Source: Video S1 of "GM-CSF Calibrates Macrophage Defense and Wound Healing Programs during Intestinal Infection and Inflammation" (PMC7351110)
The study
The authors ask how the cytokine GM-CSF, and the innate lymphoid cells that make it, affect macrophages during gut infection and inflammation, using mice, cultured mouse macrophages and human patient data.

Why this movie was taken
It is the control for a motility assay. Macrophages grown from the bone marrow of mice expressing EGFP under the ubiquitin C promoter were kept in control medium (M-CSF, no added GM-CSF), mixed into a 3D collagen gel and filmed at 37°C on a Leica SP8 microscope. Green is EGFP, which marks the cells and is not an activity sensor. The single panel is a 3D view inside a gridded box. Scale bar 10 µm. The printed clock runs from 0 to about 49 min 50 s; about 85 frames, so roughly 36 s apart if evenly spaced.

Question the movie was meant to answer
What shape do control macrophages have in the gel, and how, if at all, do their shape and position change over time?

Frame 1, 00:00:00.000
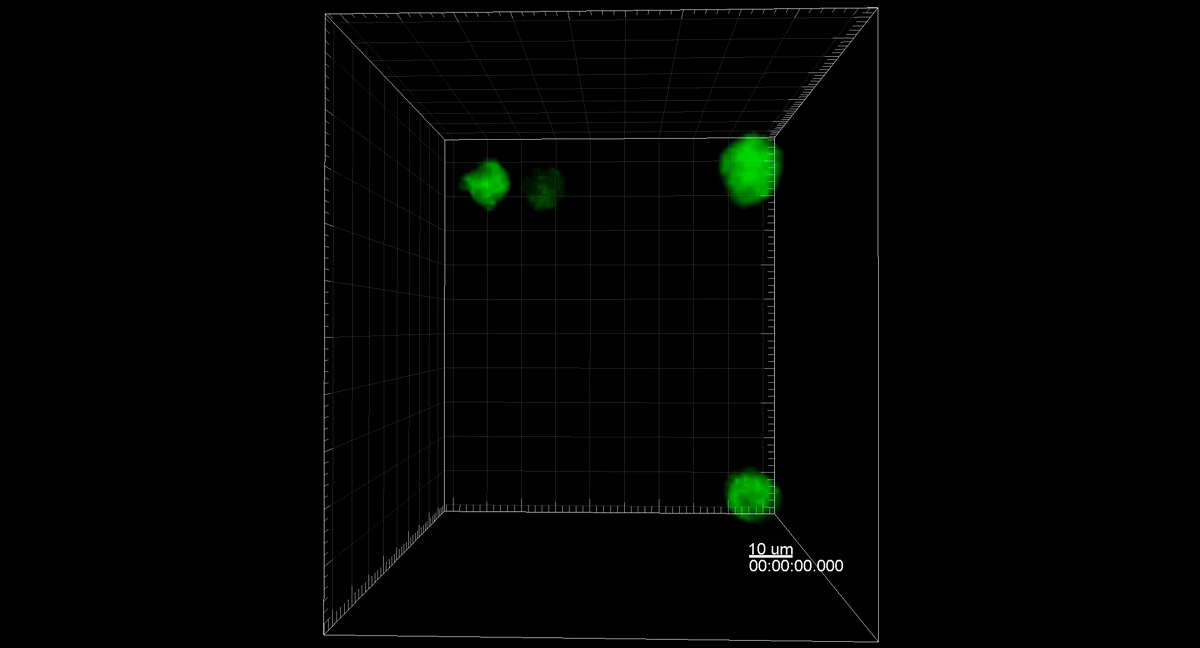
These are bone marrow-derived macrophages, tissue phagocytes grown from marrow precursors with M-CSF, which supports their survival and differentiation, and now suspended in collagen. In other work, macrophages in 3D matrices move either as rounded cells, using actomyosin contractility to squeeze through pores, or as elongated cells that push out actin-rich protrusions, grip fibres through integrins and podosomes, and sometimes digest the matrix. The collagen is unlabelled, so pore size and fibre contacts are unknown here. EGFP from the ubiquitin C promoter fills the cells and reports their shape and position, not their activation. The experiment asks what these cells do without added GM-CSF, as the baseline for the treated movie.

At the start, the four visible macrophages are compact and mostly rounded, roughly 10 to 16 µm across, with no long processes and no clear front and rear. One of the close pair has a short, blunt projection on the side away from its neighbour, possibly an early protrusion or simply an irregular edge. That neighbour is much dimmer, which could mean less EGFP, poor health or partial sampling of the cell. Rounding fits weak adhesion or recent embedding, but a single time point cannot show whether any cell is motile.

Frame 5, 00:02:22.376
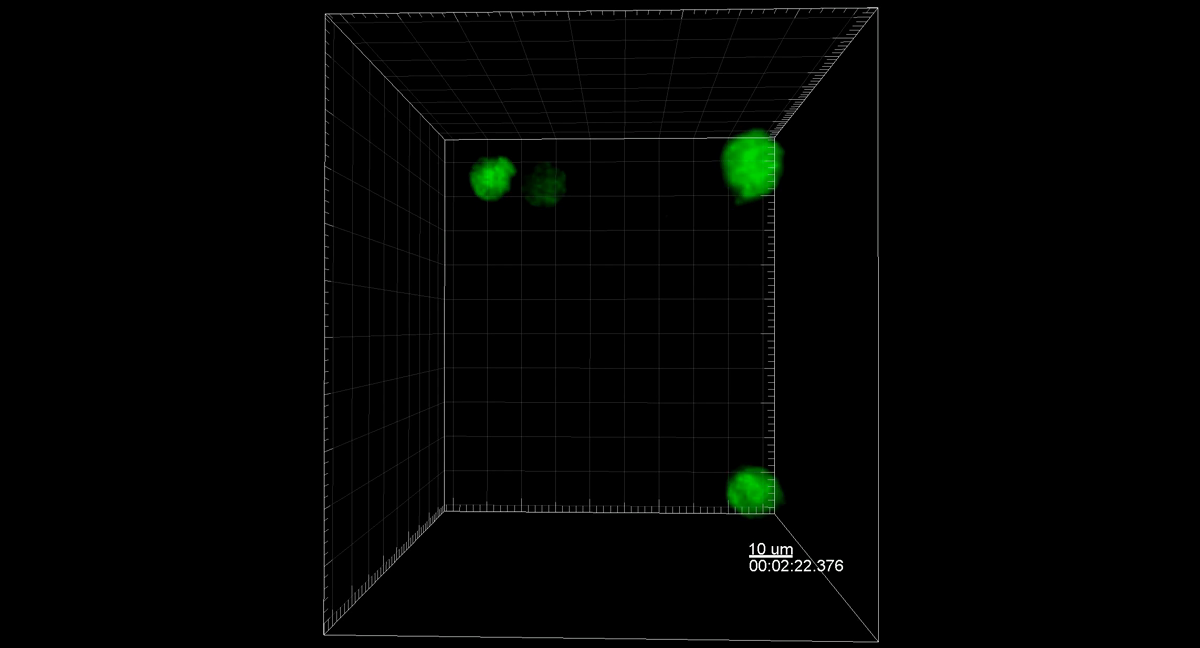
The brighter macrophage of the close pair is remodelling its edge without visibly crawling. Its blunt projection is gone within about 36 s, the cell is nearly round by 1 min 11 s, and by 1 min 47 s it puts out a small knob on a different side, obliquely toward its dim neighbour, which has become a broader lobe by 2 min 22 s. The starting projection was therefore transient rather than a fixed irregularity.

Growth and loss over tens of seconds fits either a bleb, where pressure lifts membrane off the cortex until actomyosin pulls it back, or a short actin-driven ruffle; EGFP fill cannot separate them. Switching sides suggests this cell has not settled on a stable front, probably because no protrusion has yet gained a lasting grip on collagen.

The large macrophage shows a small bump at its edge, while the other two stay rounded. All four shift about 1 µm or less in roughly the same direction, more likely gel or stage drift than migration.

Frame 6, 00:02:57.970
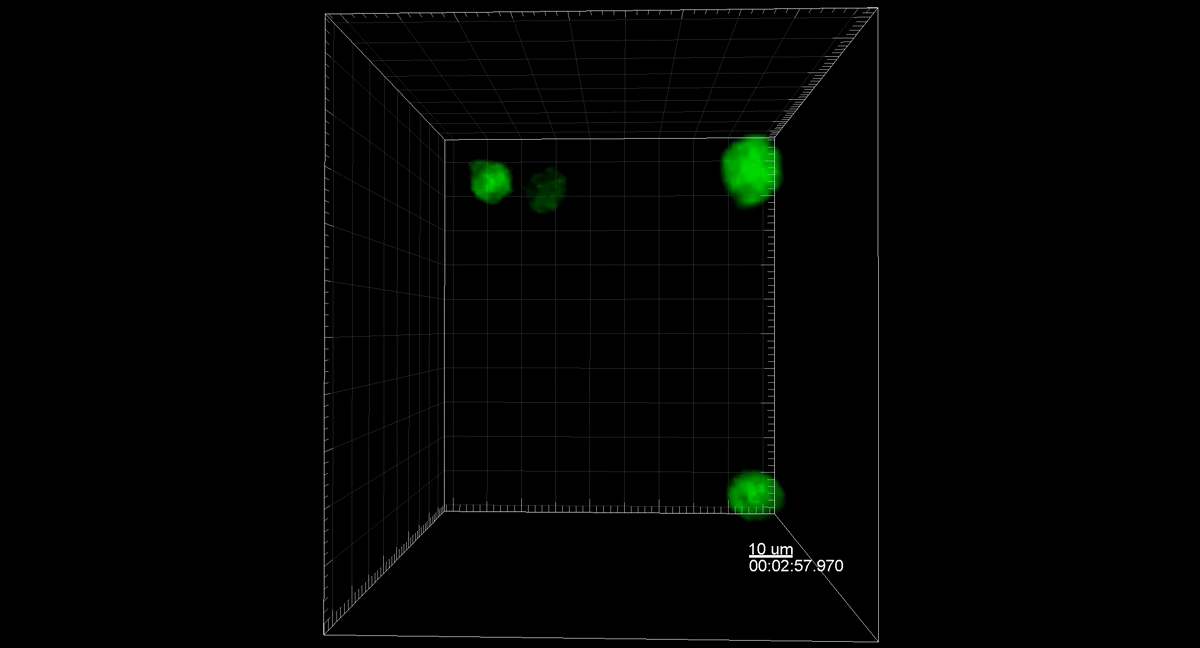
The brighter macrophage of the close pair has withdrawn its lobe within one 36 s interval, and a small corner now stands out on the opposite side, away from its dim neighbour, roughly where the first projection was. The large macrophage has also lost its small edge bump, leaving a smooth, slightly tapered end there. Two cells therefore make and retract short protrusions, and in the brighter one the active site has changed sides again. That strengthens the view that it has no stable front.

Withdrawal this fast suggests that the protrusions were not firmly anchored to collagen, so cortical actomyosin could probably pull them back. In other cells a bleb swells for about 10 to 30 s and takes 1 to 2 min to retract (PMC4632591), so timing alone leaves both blebs and brief ruffles possible.

The dim cell and the lone, distant macrophage stay compact. All four cells jump together by about 1 µm, now back against their earlier slow drift, so the large and lone cells return almost to their starting places. A reversal shared by separate cells points to the gel or stage, and no cell has clearly moved relative to the others.

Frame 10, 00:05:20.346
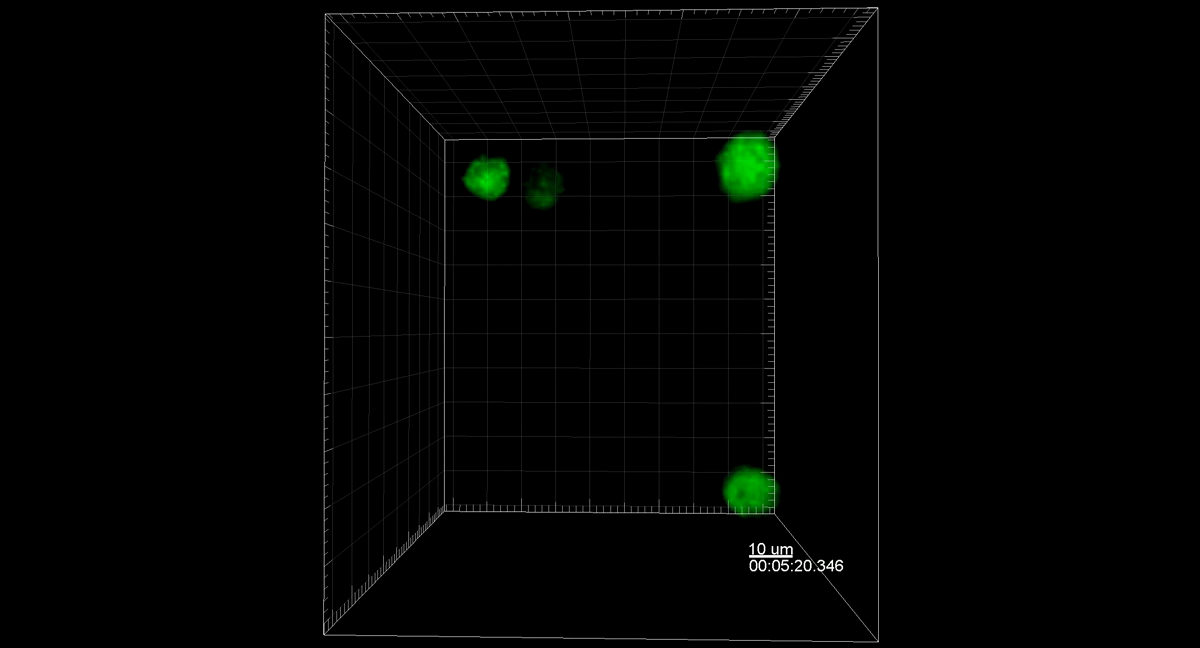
The brighter macrophage of the close pair keeps probing in more than one direction at once, without turning any protrusion into movement. By 3 min 33 s it carries two short projections: the corner facing away from its dim neighbour and a new thin one reaching obliquely toward it. The new one shrinks to a small knob by 4 min 09 s and then to a low bump, while a small point appears on the far side. By 5 min 20 s the cell is compact again, with only small points on its edge.

Simultaneous projections suggest local bursts of edge activity without one dominant front. The thin, pointed shapes look more like small actin-driven extensions than round blebs, though EGFP fill cannot prove this.

The large macrophage loses its tapered end and becomes more evenly rounded, probably through cortical tension. The lone cell stays round. All four shift together by about 1 µm, mostly in the last interval, so drift still explains their displacement better than crawling.

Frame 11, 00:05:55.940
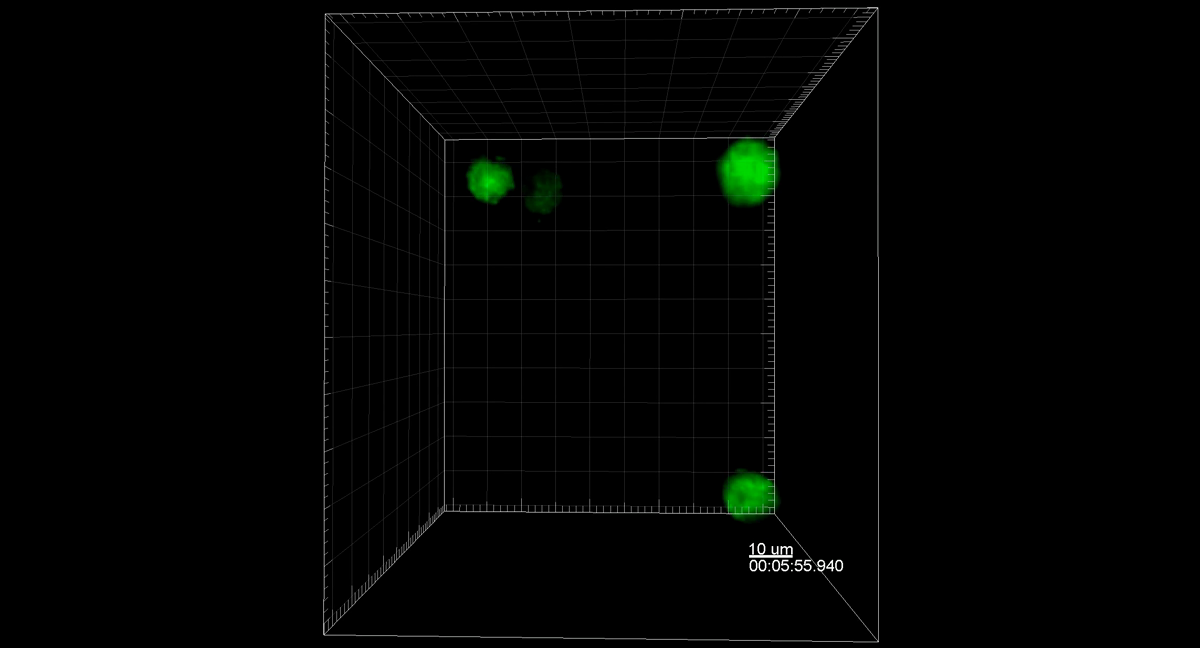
The brighter macrophage of the close pair is still reworking its edge without committing to a front. The points on its far side have flattened, while a small corner now faces its dim neighbour and a faint fleck of EGFP lies just off its edge, on the side away from the lone cell. The fleck is probably the tip of a thin extension or ruffle whose neck holds too little EGFP to see, though a shed fragment is possible.

The dim macrophage has lost signal from part of its outline, and its total EGFP signal is down to about three quarters of the starting value, while the other three keep about nine tenths. That extra loss could mean real EGFP loss, failing health or incomplete sampling of this one cell; general bleaching alone would not single it out.

The large macrophage stays smoothly rounded, and the lone cell shows only a slight edge bump. All four cells shift together by about 1 µm, mainly back against the preceding slow drift, which again favours movement of gel or stage over migration.

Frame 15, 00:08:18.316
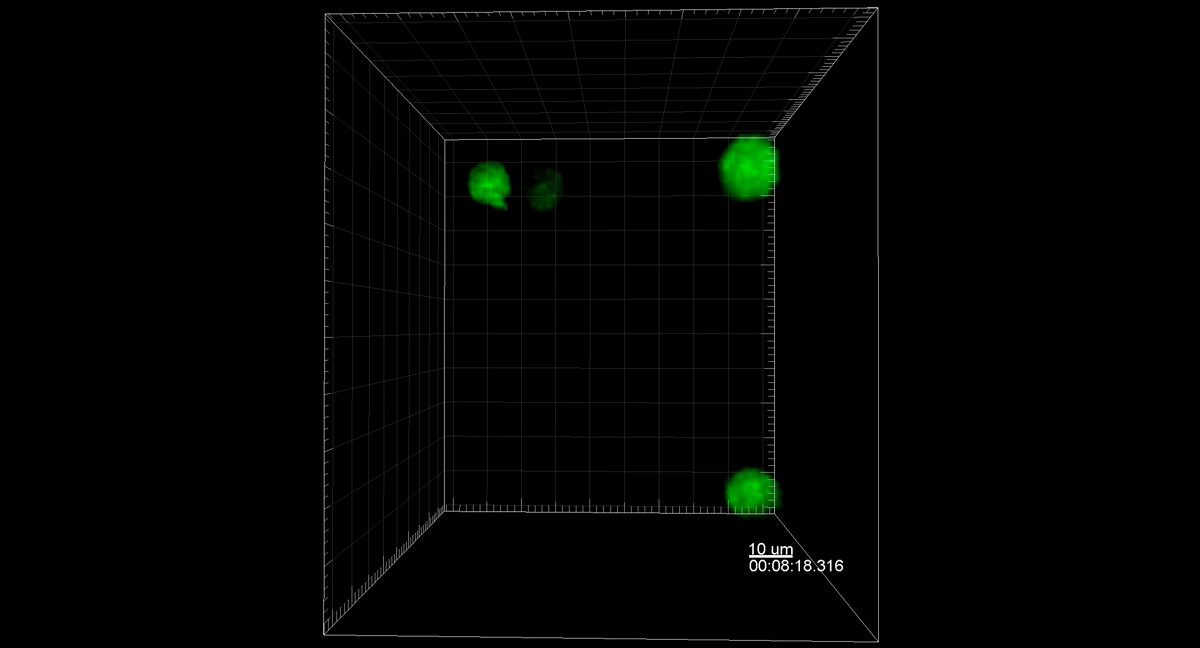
The brighter macrophage of the close pair has swapped its active edge again, and its body may have made a small move of its own. Its corner next to the dim neighbour sharpens into a thin point by 7 min 07 s, then is gone by 7 min 42 s as the edge facing the lone, distant macrophage swells. By 8 min 18 s that swelling carries a pointed projection about 2 µm long.

The other three cells drift together by about 1 µm or less, while this cell's body shifts slightly the opposite way, toward its new projection. The relative shift, roughly 1 to 2 µm, fits cortical contraction pushing cytoplasm toward a new, weakly anchored front, but reshaping in place could give the same result. It is too small to call migration.

The earlier EGFP fleck does not persist, which favours a withdrawn tip over a shed fragment. The dim macrophage holds at about 70 to 75% of its starting EGFP signal through this interval, so its fading has paused but not reversed. The large and lone cells remain rounded.

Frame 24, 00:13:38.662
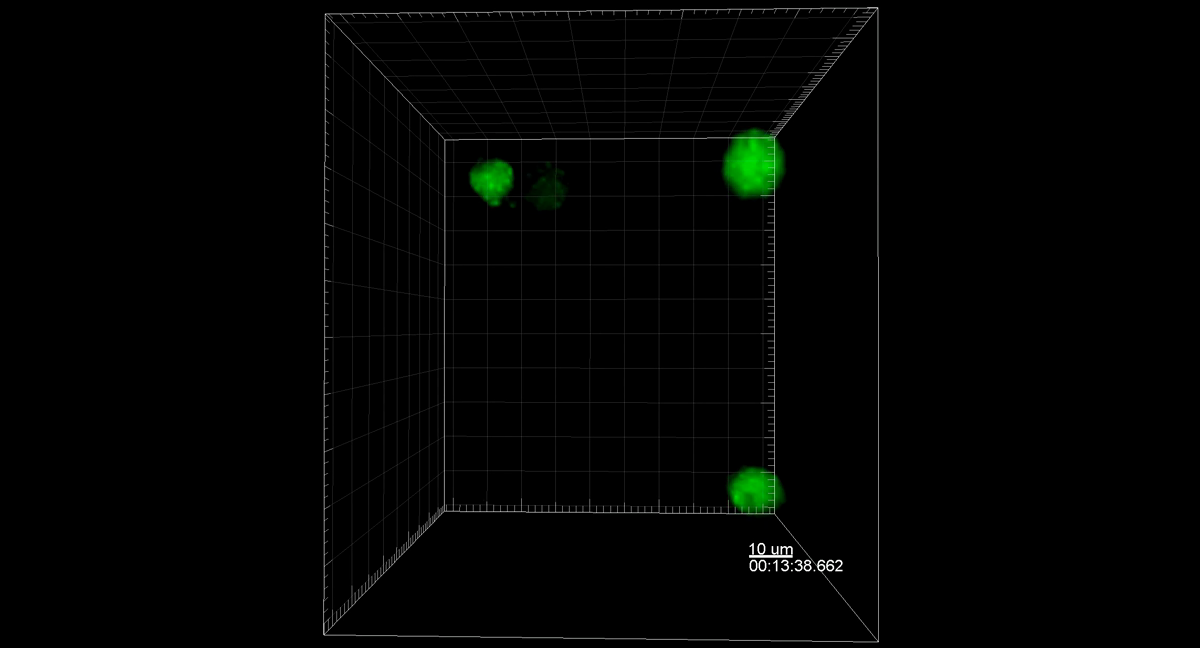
The brighter macrophage of the close pair keeps building and dismantling short protrusions, and its possible small advance has not continued. The projection toward the lone cell is gone by 9 min 30 s, when a point faces the dim neighbour. The cell rounds up by 10 min 05 s, extends a blunt tip on the opposite side at 10 min 41 s, and bulges toward the lone cell by 11 min 52 s. At 12 min 27 s it pushes a stout knob toward the dim neighbour, with a smaller one on the opposite lower edge, and these shrink by 13 min 03 s. It now bears a knob toward the lone cell, with EGFP flecks just off its edge. Its body has moved back with the other cells, so the earlier relative shift was probably reshaping rather than the start of migration.

Such rapid turnover fits local actin or bleb activity that never gains lasting traction on collagen.

The dim macrophage has fallen from about three quarters to half of its starting EGFP signal, while the other three hold steady, so the loss belongs to this cell. Specks beside its faint upper margin could be thin extensions, shed fragments of an unhealthy cell, or patchy detection of weak EGFP. The large and lone macrophages stay compact, and the shared shift of about 1 µm still suggests drift.

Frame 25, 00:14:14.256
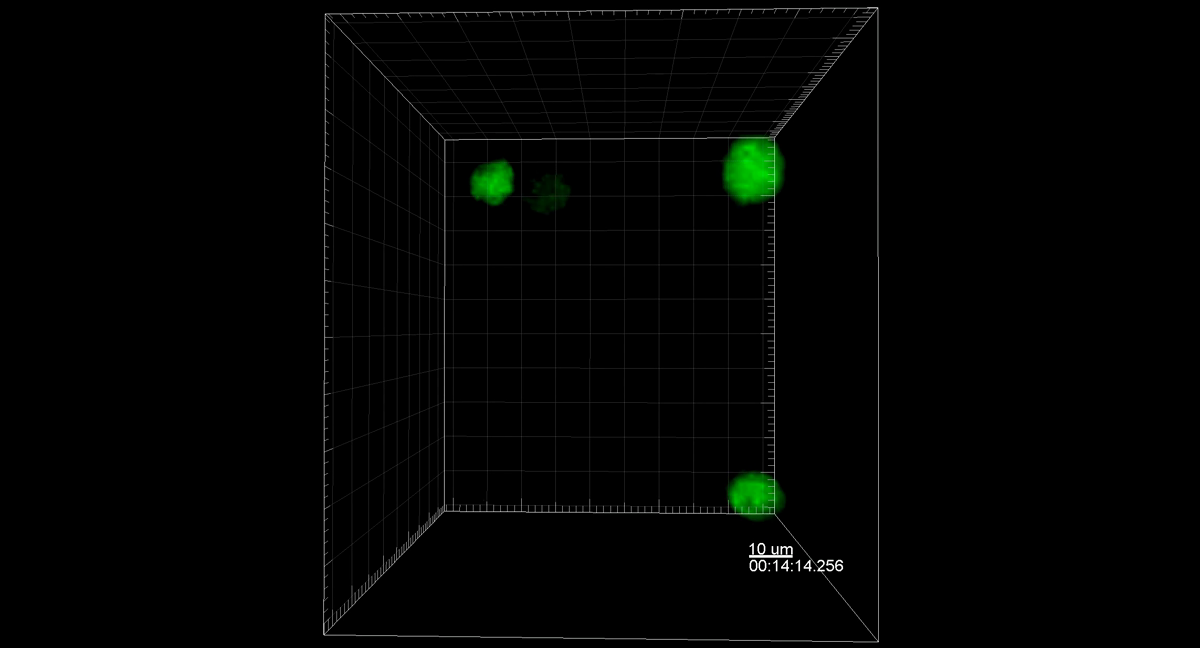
The brighter macrophage of the close pair has again taken back its protrusion within one interval. The knob facing the lone cell and its nearby EGFP flecks are gone, and a small corner now stands out on the upper edge nearest the dim neighbour. The flecks vanished together with the knob, which suggests they were parts of the same withdrawn edge, probably pulled in by cortical actomyosin before gaining a hold on collagen.

The dim macrophage has also lost the specks along its upper margin, while its ragged outline extends slightly toward its neighbour. This makes stable shed fragments less likely, but weak EGFP cannot separate brief extensions from patchy detection.

The large and lone macrophages remain compact. Although far apart, they shift in the same direction by about 1.3 µm, a little more than in most earlier intervals, and the close pair follows. Drift of the gel or stage still explains this better than migration.

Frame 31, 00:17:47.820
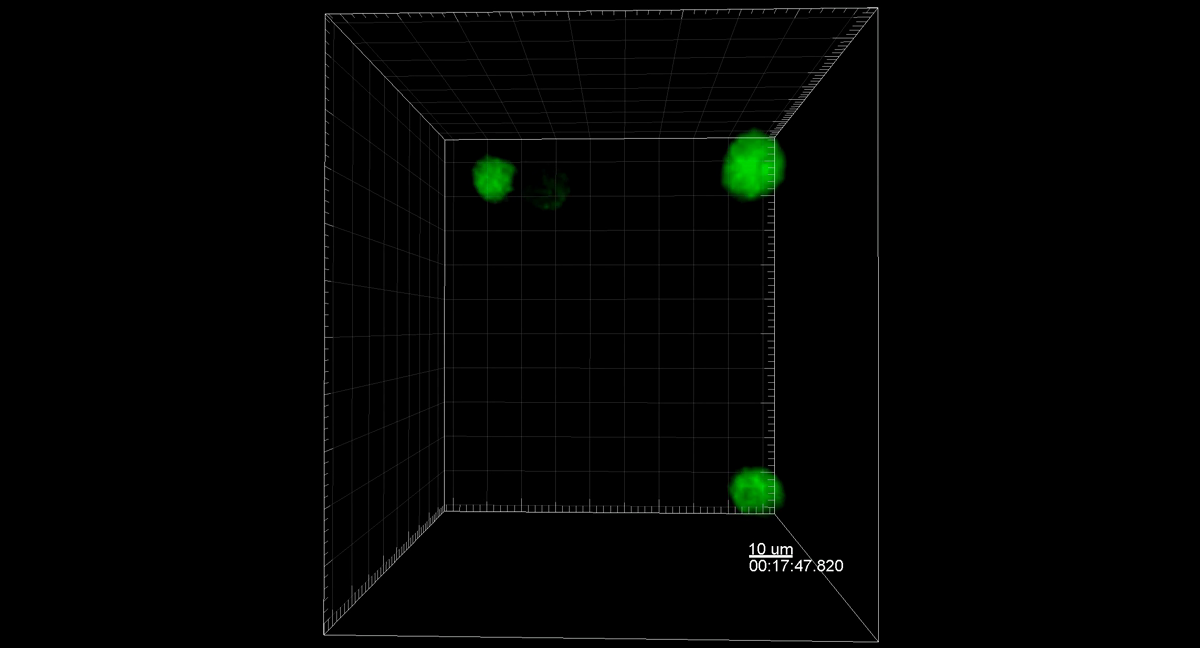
The brighter macrophage of the close pair has carried one protrusion further than usual, then abandoned it. The corner nearest its dim neighbour lengthens by 14 min 49 s and becomes a narrow, knob-tipped finger about 2 µm long at 15 min 25 s, but is gone by 16 min 01 s, leaving the cell nearly round. Short points then appear on several sides and shrink again. The narrow finger suggests actin-driven extension more than a simple round bleb, and its rapid loss suggests that it gained no lasting grip on collagen.

The dim macrophage drops from about half to under a third of its starting EGFP signal and loses most of it on the side facing its neighbour. The other three cells stay at nearly constant brightness, so this cell is losing EGFP signal steadily rather than flickering. What remains still covers almost the cell's former width, which suits EGFP thinning out within the cell better than the cell slipping out of the imaged volume, where its outline should shrink.

The large macrophage is slightly tapered at its outer end again, while the lone cell stays round. The large and lone cells shift together by only about 1 µm over 3.5 min, so there is still no clear migration.

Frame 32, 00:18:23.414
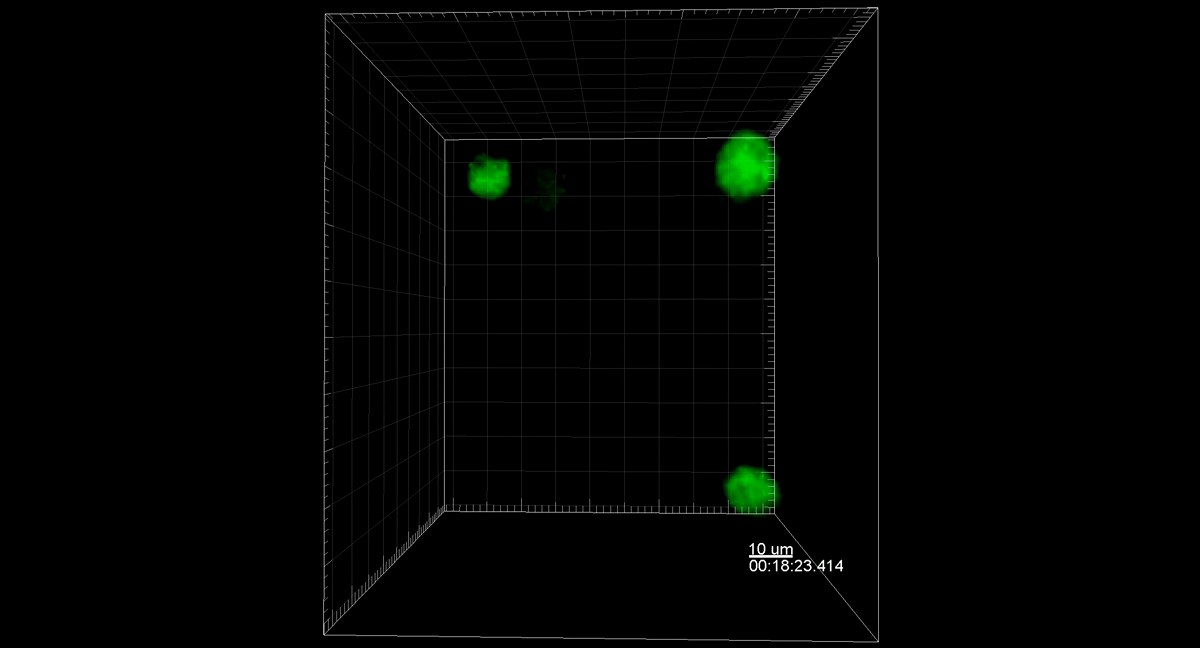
All four macrophages are carried the same way by roughly 1 to 1.5 µm in about 36 s, as far as they moved in the preceding 3.5 min. Such a shared jump by widely separated cells points to gel or stage displacement, not coordinated crawling. The large macrophage shifts more than the others, as it does in most shared jumps, which perspective would produce if it lies nearest the viewer, so it is weak evidence for movement of its own.

The brighter macrophage of the close pair now has a squarer outline with small points along its upper margin, including the corner toward its dim neighbour. Its cortex is still active at several sites, with no dominant front.

The dim macrophage has faded again, to about a fifth of its starting EGFP signal, and its formerly clearer far rim has broken into faint patches and specks. In the shared jumps it moves about as much as the lone cell does, so the two probably lie at similar depths, yet the lone cell stays bright. A shift of the whole field out of the imaged volume should dim both, so EGFP loss or failing health in this one cell is likelier. The large and lone macrophages stay compact.

